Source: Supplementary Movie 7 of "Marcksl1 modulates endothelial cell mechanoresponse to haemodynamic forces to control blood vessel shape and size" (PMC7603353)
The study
The authors ask how the actin-binding protein Marcksl1 and the actomyosin cortex affect endothelial cell membrane and shape in blood vessels of living, anaesthetised zebrafish embryos, using live confocal imaging.

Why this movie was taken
To follow non-muscle myosin II in endothelial cells at 2 days post-fertilisation. The legend lists two conditions: a wild-type intersegmental vessel (Myl9b-EGFP; kdr-l:ras-mCherry membrane label) and an embryo with mosaic endothelial overexpression of Marcksl1b. They appear to be shown one after the other, wild type first, but no condition label is visible in the two frames checked. Green is Myl9b (myosin II light chain); magenta is endothelial membrane in wild type and apparently tagged Marcksl1b, used as membrane marker, in the overexpressing cell (the legend calls both proteins EGFP-tagged, so the exact tag is unsure). Panels: left green, middle merge, right magenta. Clock in minutes:seconds, 00:00 in the first frame and 14:56 in the last; it may restart between conditions. Scale bar 2 µm.

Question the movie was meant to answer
Where is myosin II in these cells over time, and how does its distribution relate to the shape of the cell membrane in each condition?

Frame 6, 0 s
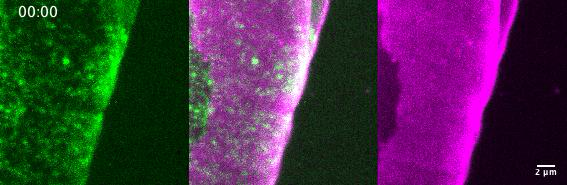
The wall of this intersegmental vessel is a thin endothelial sheet, probably already carrying blood at 2 days post-fertilisation. Beneath each endothelial membrane lies the cortex, an actin mesh that non-muscle myosin II crosslinks and contracts. In other cells, cortical tension and membrane-cortex attachment resist internal pressure; where either fails locally, the membrane can balloon into a bleb, and returning actin and myosin can pull it back (PMC3989058). Marcksl1 binds actin, so the experiment asks whether excess Marcksl1b alters where myosin sits and how well the membrane holds its shape.

A title card labels this first sequence wild type. Myl9b, reporting myosin II, forms many small puncta over a diffuse pool, likely clusters or minifilaments in the cortex, and is enriched along part of the vessel's outer border. Some of that enrichment may arise because the border is viewed edge-on, which would also brighten the membrane label there. The membrane is smooth and gently curved, with no blebs, so the cortex appears to be containing it. Near one end the membrane separates into two lines, perhaps opposite faces of a thin cell or overlapping neighbours. A membrane-poor patch still contains Myl9b puncta; its identity is unclear from one frame.

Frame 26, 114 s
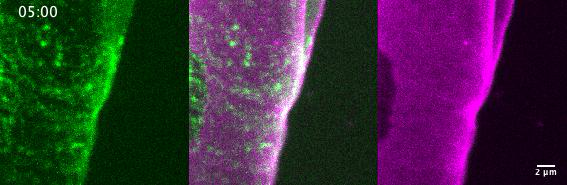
Myosin II in this cell is being rebuilt into a more ordered pattern within minutes. Most small Myl9b puncta change between frames, whereas one bright cluster can be followed until about 04:15. By 05:00 many puncta have joined or lined up into short streaks running inward from the outer border, roughly across the vessel. Probably myosin is gathering on transverse actin bundles, which could bear tension around the vessel wall, but actin is not labelled.

Over the same period a slight bend in that border sharpens into a shallow notch, and Myl9b brightens there by 04:15. Local contraction could be drawing the membrane in, although the notch may also be a junction or a pull from a neighbour, and its edge-on view adds to the signal. The membrane stays smooth and free of blebs. Where it splits in two, diffuse Myl9b fills the gap, favouring a thin layer of cytoplasm between opposite cell faces.

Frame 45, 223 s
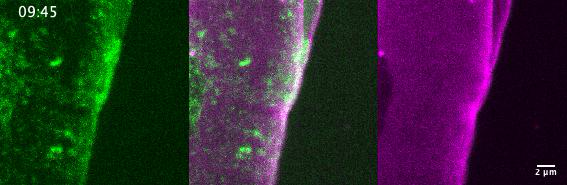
Myosin II has shifted from many small puncta and streaks to fewer, larger clusters, so the ordering I described was transient: most transverse streaks have broken up by 06:30. One mid-wall site keeps its myosin throughout. The spots lined up along the vessel there at 05:00 lie where the bright early cluster sat; they fade until about 06:30, then condense by 07:15 into a compact, bright body that has turned more crosswise by 09:45. A site that loses and regains myosin in place suggests a lasting local anchor or activator, rather than random encounters of minifilaments. A second cluster is clear nearer the other end by 07:15, and bright Myl9b is still there at 09:45. Contraction probably gathers minifilaments into such foci while others disassemble, although new recruitment could also contribute.

Along the outer border, Myl9b fluctuates, then forms a broad patch on one side of the notch. The notch has softened without deepening, so there is no sign of continuing constriction. The membrane stays smooth and bleb-free during this turnover. The large bright body seen only at 08:15 may be a blood cell passing through the lumen, rather than a cortical assembly.

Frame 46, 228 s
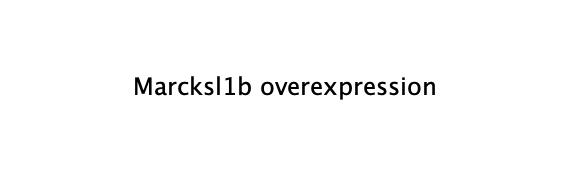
No cell is in view here: a title card announces Marcksl1b overexpression, so the change marks a switch of embryo, not a response of the wild-type vessel just watched. The baseline from that vessel is a cortex whose Myl9b puncta, streaks and clusters turn over within minutes while the membrane stays smooth and bleb-free.

The next cell carries excess Marcksl1b. In other work, MARCKS-family proteins bind acidic lipids in the inner membrane leaflet (PMC9774185) as well as actin, so the surplus could alter cortical actin organisation or membrane-cortex attachment. If it weakens the cortex, internal pressure should push the membrane out locally, with myosin sparse as a bulge grows and probably gathering if it retracts. If it stiffens the cortex, the membrane should stay smooth. Expression is mosaic, so neighbouring cells may be unaffected.

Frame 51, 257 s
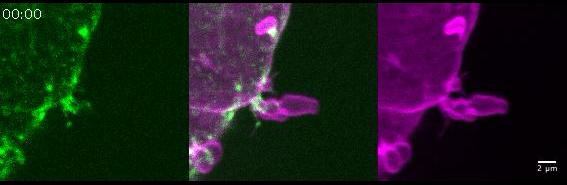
This Marcksl1b-overexpressing cell already fails to keep its membrane smooth, unlike the wild-type vessel. From a corner of its border it extends a hollow, lobed protrusion roughly 6–7 µm long, with a smaller bulge beside it, a cluster of rounded membrane loops farther along and a few fine, filopodium-like spikes. The rounded outlines suggest blebs, where pressure pushes out membrane that the cortex no longer holds. The outer lobe lacks even the diffuse Myl9b seen in the vessel wall, so it may be filled with blood plasma rather than cytoplasm; the same study's dextran movie shows tracer-filled Marcksl1b blebs. Blood pressure may then be the force behind them. One frame cannot show whether they are growing or retracting.

Myl9b is concentrated at the base of the long protrusion and around its inner lobe, but is barely detectable in the outer lobe, although the membrane there is strongly labelled. Probably the outer lobe lacks a contractile cortex, while myosin at the base narrows the neck or is beginning to reassemble. Myl9b is abundant among the rounded loops, perhaps a later stage. A compact, membrane-rich body inside the border carries Myl9b on one side only; it may be a collapsed bleb or folded membrane.

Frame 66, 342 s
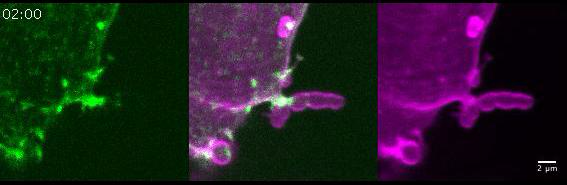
Myosin II in the Marcksl1b-overexpressing cell gathers at the root of the long protrusion without pulling it back. By 00:40 the scattered Myl9b there has condensed into a compact, bright cluster, which persists to 02:00 while most of the shaft stays almost free of Myl9b. This favours myosin narrowing the neck over a contractile cortex reassembling along the protrusion. The shaft bends at its tip, becomes beaded, then smooths into a tube still about 7 µm long; its apparent advance is mostly drift of the whole vessel. Such deformability would fit membrane with little cortical support, and its persistence contrasts with many blebs in other cells, which retract within a minute or two.

A Myl9b-poor side lobe becomes distinct beneath the base, probably another bleb. By contrast, the small neighbouring bulge is rounded at 01:20, then narrows as Myl9b collects beside it, consistent with myosin-driven retraction. A filopodium-like spike also extends from 00:40, and by 02:00 only a spot remains near its former path.

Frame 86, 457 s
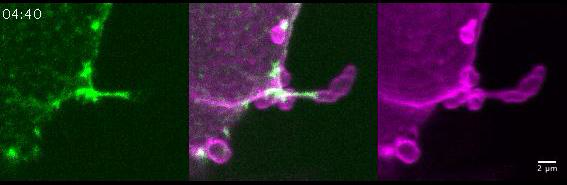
Myosin II now spreads out along the long protrusion and appears to squeeze it from the base, without pulling it back in. Myl9b forms a short sleeve at the root by 02:24, partly outlines the beaded shaft by 03:44, and fills a thin line about 4 µm long by 04:40. Over the same stretch the hollow tube collapses into a narrow stalk. So I was wrong to favour neck narrowing alone: a contractile cortex probably does reassemble here, base first.

The still Myl9b-poor tip buds a rounded lobe at 02:56, which then enlarges and elongates, making the protrusion nearly 2 µm longer. Contraction behind it is probably driving the bleb's fluid, likely plasma, into membrane with little cortical support, although new inflow from the vessel under blood pressure could also contribute.

The small neighbouring bulge reinflates at 02:56, flattens at 03:20 and returns by 03:44, so its retraction was not final. By 04:16 several rounded membrane loops crowd the base beside dense Myl9b, suggesting repeated blebbing around a contractile focus.

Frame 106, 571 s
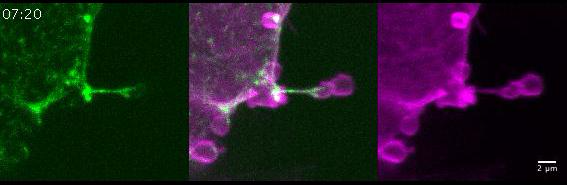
Myosin II keeps advancing along the long protrusion, yet still does not shorten it appreciably. The Myl9b line reaches about 5–6 µm by 05:36, spreads little further, and the stalk stays thin. Fluid, probably plasma, is likely squeezed toward the tip: the elongated terminal membrane folds at 06:24 and resolves into two rounded lobes by 06:56, with the protrusion near its longest, almost 9 µm. At 07:20 the inner lobe is smaller and Myl9b partly outlines its near side, whereas the outer lobe remains Myl9b-poor. Contraction therefore seems to redistribute contents, perhaps leaving the bulb stranded beyond a stalk too narrow for easy return flow.

Along the nearby border, a new bleb appears at 05:04; Myl9b concentrates at its root by 05:36, but the bleb is still there at 07:20. At the protrusion's base, loops beside Myl9b change shape and crumple into a dense membrane mass, consistent with collapsing blebs. The membrane-rich body changes apparent orientation between frames while Myl9b stays at one end, suggesting it is loosely tethered rather than a fixed fold.

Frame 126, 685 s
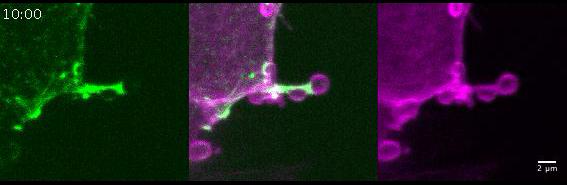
Myosin II now does shorten the long protrusion, so my view that it only redistributed contents no longer holds. The protrusion shrinks steadily, from about 8.3 µm beyond the border at 07:20 to 6.1 µm at 10:00, a little under 1 µm per minute. The Myl9b line shortens with it, from about 6 to 4.6 µm, while turning from a thin, beaded strand into a thicker, brighter rod that flares at the neck of the outer bulb. Probably enough minifilaments have now joined the reassembling cortex to contract it lengthwise as well as squeeze it. The outer bulb, still Myl9b-poor, elongates at 08:40 and then becomes rounder and smaller, so its contents may partly return. The inner lobe persists beside the stalk, with Myl9b mainly on its stalk side.

The nearby border shows a fuller bleb cycle. One bleb flattens at 07:44, a Myl9b-poor lobe swells by 08:40, and Myl9b partly outlines its successors at 09:36 before they collapse into crumpled membrane by 10:00. Excess Marcksl1b therefore does not prevent myosin recruitment or retraction here, although recovery on the long protrusion is slow and incomplete.

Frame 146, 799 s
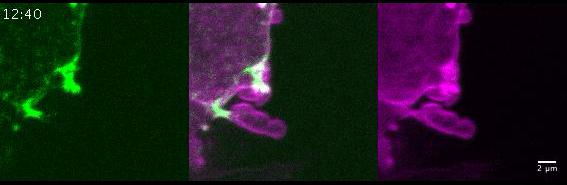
Myosin II finally pulls the long protrusion in, so I was wrong to call its recovery incomplete. The outer bulb goes first: round at 10:24, it is gone at 10:32, when both lobes form one pointed sac. Since Myl9b had not outlined that bulb, it probably emptied back past its neck as the rod, already shrinking, shortened toward the base. The protrusion is about 3.5 µm long by 10:56. Myl9b outlines the remaining sac by 11:20, and by 11:44 the sac has crumpled into a dense membrane mass, so its final collapse probably did need a contractile cortex around it. A fine spike, perhaps a membrane tether left by the emptied bulb, outlasts it briefly.

Meanwhile the nearby border starts another cycle. A Myl9b-poor bleb elongates by 10:56, and a second lobe appears beyond it at 11:12, faint at first, perhaps because it lies partly out of focus. Myl9b surrounds the shrinking inner lobe at 11:44 and then condenses at the root. The far end of the Myl9b-poor outer part lies about 7 µm from the root by 11:36 and hardly moves by 12:40, so the inner lobe's fluid may have drained back to the vessel as readily as it was pushed outward.

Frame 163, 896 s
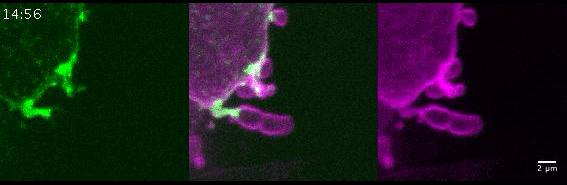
Myosin II is repeating on the newer long bleb the base-first advance seen on the first protrusion. Myl9b lengthens from a stub at the root into a rod about 2–3 µm long by 14:56, and the base of the bleb narrows around it to a stalk. The rest stays hollow and Myl9b-poor. Its tip buds a lobe at 14:08–14:32, and the bleb lengthens from about 7.5 to 9 µm by 14:40, so contraction is probably squeezing plasma forward, although blood pressure could also inflate the tip. By 14:56 the lobe has evened out into a two-lobed bulb and the bleb has recoiled to about 8 µm, with Myl9b still confined to the base; this recoil looks like partial emptying rather than retraction by a complete cortex.

At the neighbouring Myl9b-rich focus, membrane loops crumple by 13:52, yet new Myl9b-poor lobes stand there by 14:56. Farther along the border, a small bleb rounds up by 14:08 and Myl9b collects at its base.

In this cell, then, excess Marcksl1b accompanies repeated cortical failure, with myosin following rather than preventing each bleb. The wild-type vessel turned over its myosin without blebbing, but each condition is represented by one example.

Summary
Endothelial membrane is held by an actin cortex that myosin II contracts. In the wild-type vessel (clock 00:00–09:45), Myl9b puncta transiently line up as streaks by 05:00, then give way to fewer, larger clusters by 07:15, one of them at a site that held myosin from the start. The membrane stays smooth, so the cortex turns over within minutes without losing hold of it.

The clock restarts for the Marcksl1b-overexpressing cell, which blebs from the start. Its long protrusion is a hollow, Myl9b-poor tube at 02:00, with myosin concentrated at the root. Myl9b then advances along it (02:24–05:36) as the shaft narrows and the tip swells, probably because fluid is squeezed forward. That fluid is likely blood plasma: the lumen lacks diffuse Myl9b, and the study's dextran movie shows tracer-filled Marcksl1b blebs. The Myl9b line thickens into a rod, and the protrusion shortens steadily from about 8.3 µm (07:20) to 6 µm (10:16). Its outer bulb empties between 10:24 and 10:32; the remaining sac, outlined by Myl9b at 11:20, crumples by 11:44. A second bleb spans about 7 µm by 11:36, reaches 9 µm at 14:40 as Myl9b fills its narrowing base, then recoils slightly. Shorter blebs recur nearby.

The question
The movie answers this partly. In wild type, myosin II forms changing puncta, streaks and clusters beneath smooth membrane, with enrichment at the outer border that is partly an edge-on effect (00:00–09:45). With excess Marcksl1b, myosin is sparse in hollow blebs and concentrated at their roots (02:00, 14:56). It then occupies narrowing stalks (04:40–05:36, 10:00) and outlines membrane that subsequently collapses (11:20–11:44), although one bulb emptied before myosin surrounded it (10:32). Myosin thus follows bulging and accompanies retraction. Timing alone does not prove that contraction drives the retraction or that Marcksl1b weakens the cortex: actin, bleb contents and pressure are not shown, each condition has one example, and the membrane markers differ.

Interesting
First, Myl9b enters both long blebs base-first, rather than all around the membrane together. The cortex may grow outward from a root focus. I am fairly confident of the pattern, less so of the mechanism. Imaging Lifeact with Myl9b, and photobleaching the rod, could separate outward growth from local assembly.

Second, tips enlarge while stalks narrow (02:56, 06:56, 14:08–14:40), so myosin may initially prolong a bleb by pumping plasma forward, or blood pressure may inflate tips that lack cortex. I am moderately sure of the association. Tracking a plasma tracer and bleb volume, with and without acute myosin inhibition, ablation of the rod or slowed blood flow, would separate these.

Third, new blebs arise repeatedly beside Myl9b-rich foci (04:16, 08:40, 14:56). In other cells, local myosin activity may tear the cortex or raise pressure (PMC3989058); these sites may also simply be weak. I am moderately sure of the association and unsure of its cause. Optogenetic activation of RhoA at a quiet border, with a membrane-cortex linker reporter such as ezrin, could distinguish these.

